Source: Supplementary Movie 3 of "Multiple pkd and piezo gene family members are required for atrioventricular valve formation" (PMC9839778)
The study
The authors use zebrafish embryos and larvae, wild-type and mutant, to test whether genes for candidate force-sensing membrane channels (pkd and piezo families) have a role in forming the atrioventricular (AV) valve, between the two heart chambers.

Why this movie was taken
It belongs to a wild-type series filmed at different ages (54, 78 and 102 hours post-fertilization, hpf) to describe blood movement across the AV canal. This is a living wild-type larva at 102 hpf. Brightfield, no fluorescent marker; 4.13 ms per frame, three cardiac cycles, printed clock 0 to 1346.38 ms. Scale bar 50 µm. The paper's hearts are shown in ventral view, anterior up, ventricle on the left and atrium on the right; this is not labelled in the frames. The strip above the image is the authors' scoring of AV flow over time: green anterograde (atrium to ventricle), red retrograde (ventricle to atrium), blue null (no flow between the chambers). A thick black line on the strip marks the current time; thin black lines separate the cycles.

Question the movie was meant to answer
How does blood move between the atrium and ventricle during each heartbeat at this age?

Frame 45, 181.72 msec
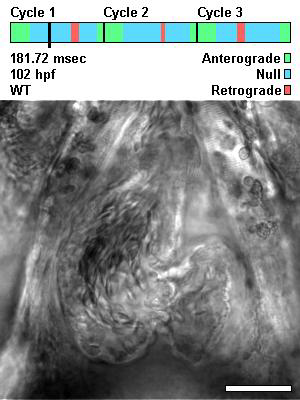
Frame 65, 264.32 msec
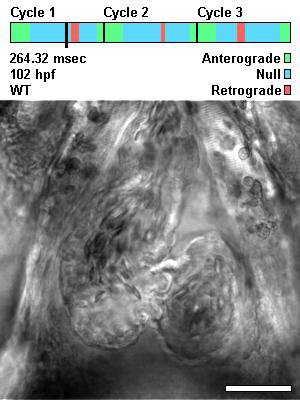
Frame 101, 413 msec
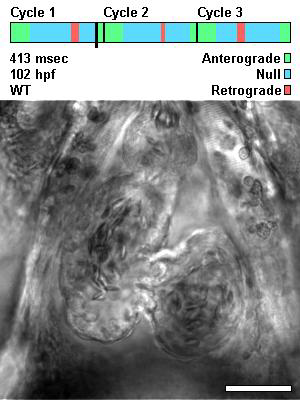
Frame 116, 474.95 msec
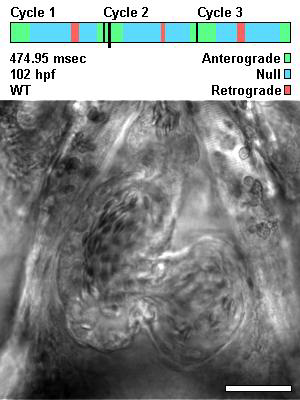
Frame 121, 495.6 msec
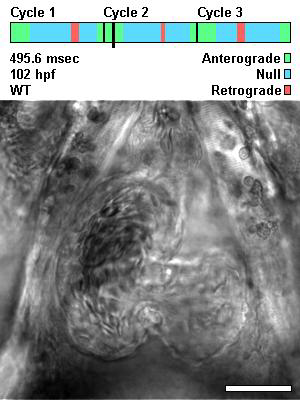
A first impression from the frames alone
An erythrocyte lodges in the closed valve cleft and may plug it. Seen: after the scored leak of beat 1, a thin dark spindle lies between the leaflets (frames 84-101) until the canal opens. A similar dark spindle lies there in beat 2 (frames 204-205). No comparable cell is evident late in beat 3. Inference: the cleft may be narrow enough to trap a deformable nucleated erythrocyte, which could partly block backflow and press on the leaflet endocardium. The shortest scored leak (beat 2) is also the beat with many cells crowding the ventricular mouth, while the nearly cell-free mouth of beat 3 has a leak about as long as beat 1. Three beats cannot establish a relation.

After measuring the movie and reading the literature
A blood cell rests in the valve slit
In two of three filmed heartbeats of one young zebrafish, a dark spindle that is probably a red blood cell rests at the slit between the two valve flaps for about 70-75 ms before the valve reopens, but it arrives after the scored leak has ended, so it did not stop that leak.

What could not be tested comes first. This is one larva, three beats, one focal plane and no label, so depth, cell identity and any force on the valve remain open. No other 102 hpf movie exists in the set.

Within those limits, the sighting holds in 2 of 3 beats. After registration to the superior leaflet, a dark bar in the cleft has contrast 62 and 55 grey levels in beats 1 and 2, and 10 in beat 3. Choosing the reference from any beat changes nothing. The leaflets look much the same in all three, so a permanent leaflet edge is unlikely. Beat 2 lies just below the 99th percentile of the same score across the image, which includes free cells. The bar is about as thick as free spindles.

Entry is visible in one of the two events. In beat 1 a spindle waits at the ventricular mouth, turns, and moves about 10 µm relative to the valve into the cleft. It fades while turning. In beat 2 the bar simply appears, so a cell coming from another depth, or a plasma slit, remains possible. I favour a passively carried erythrocyte in the slit, at 65% for beat 1 and 50% for beat 2.

The plug idea came out against the evidence. The authors' strip places leaks at about frames 71-80, 176-181 and 265-274. The bar forms at frames 84 and 192, after the leak in 2 of 2 occupied beats. Beat 3 stays null later without it. The vertical leaflet gap differs by at most 0.25 pixels from the empty beat, so pressing is not supported either.

A caution about leak scoring is weaker than I first wrote. A dark streak crosses the cleft during scored reverse flow in 2 of 3 beats; in beat 3 I saw no clear crossing cell. Leak duration may depend partly on visible cells, but three beats do not show it.

Elsewhere, the pkd1a mutant shows no still spindle in 0 of 3 beats, and the crowded 78 hpf wild type cannot be read. Neither is a matched control. In the source paper, Fig. 1, Fig. 2 and Fig. S1 report flow fractions, chamber sizes and valve shape, not a held cell; the text says reverse flow is almost absent at this age. The nearest opened paper, PMC2773122, links erythrocyte number to reverse flow through viscosity. What remains new is a small description: a cell-like body resting at the slit in 2 of 3 beats. It is probably ordinary passive transport, with low interest unless labelled three-dimensional imaging shows true contact.

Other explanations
What the bar is: (1) Cell above or below the slit: about 20% in beat 1, 25% in beat 2. For: unchanged gap, fading, no entry in beat 2. Against: alignment with the slit and removal at opening. Brightfield cannot decide. (2) Plasma slit opening in beats 1 and 2 only: 10% and 20%. For: same phase of appearance, no entry in beat 2. Against: gap unchanged vertically, thickness and contrast like a cell, entry in beat 1. (3) Leaflet edge: about 5%. Against: contrast 10 in beat 3 whichever beat is the reference.
What it does: (4) It ends the scored leak: under 5%, wrong order in 2 of 2. (5) Scored leak partly follows visibility of a crossing cell: a dark streak crosses during the red interval in 2 of 3 beats (contrast 37-50 at frames 72-76, 31-36 at 177-179). Against: in beat 3 (265-274) I saw no clear crossing cell in the cleft although retrograde was scored. This is therefore only a caution, about 40%.

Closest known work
Nearest, opened by passages: PMC2773122. Same: AV flow scored from blood cell motion; gata1 and gata2 knockdown show that erythrocyte number alters the retrograde fraction, attributed to viscosity. Differs: mostly 48 hpf, no cell resting between leaflets. What is left as new is only the description of a cell-like body at the closed slit in 2 of 3 beats. PMC13025464, opened by passages: passing blood cells raise local wall shear; gata1 mutants have valve defects; microbeads obstructing flow block valve formation. No held cell in the passages returned. PMC6831700, opened by passages: valve ablation raises retrograde fraction at larval stages; no held cell. PMC8284633, opened, only a reference passage came back. PMC4271066 could not be opened.

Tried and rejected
Fixed-line kymograph: hard to read because the valve moves; replaced by leaflet-registered contrast. Self-reference to beat 3: repeated with the other beats, same result. Background score: beat 2 sits just below the 99th percentile of an image grid that includes free cells. Leaflet widening: tested, not found. Duplicate frames: none. Exit at opening (frames 101-107, 209-216): a streak moves toward the ventricle in beat 1, identity uncertain. Comparing leak length with crowding: dropped, three beats and a score based on cell motion. Other movies viewed for all three beats of pkd1a and 78 hpf wild type: no match. Eight literature searches: no held cell found. Not possible here: depth, cell label, more 102 hpf larvae, larvae with few erythrocytes.

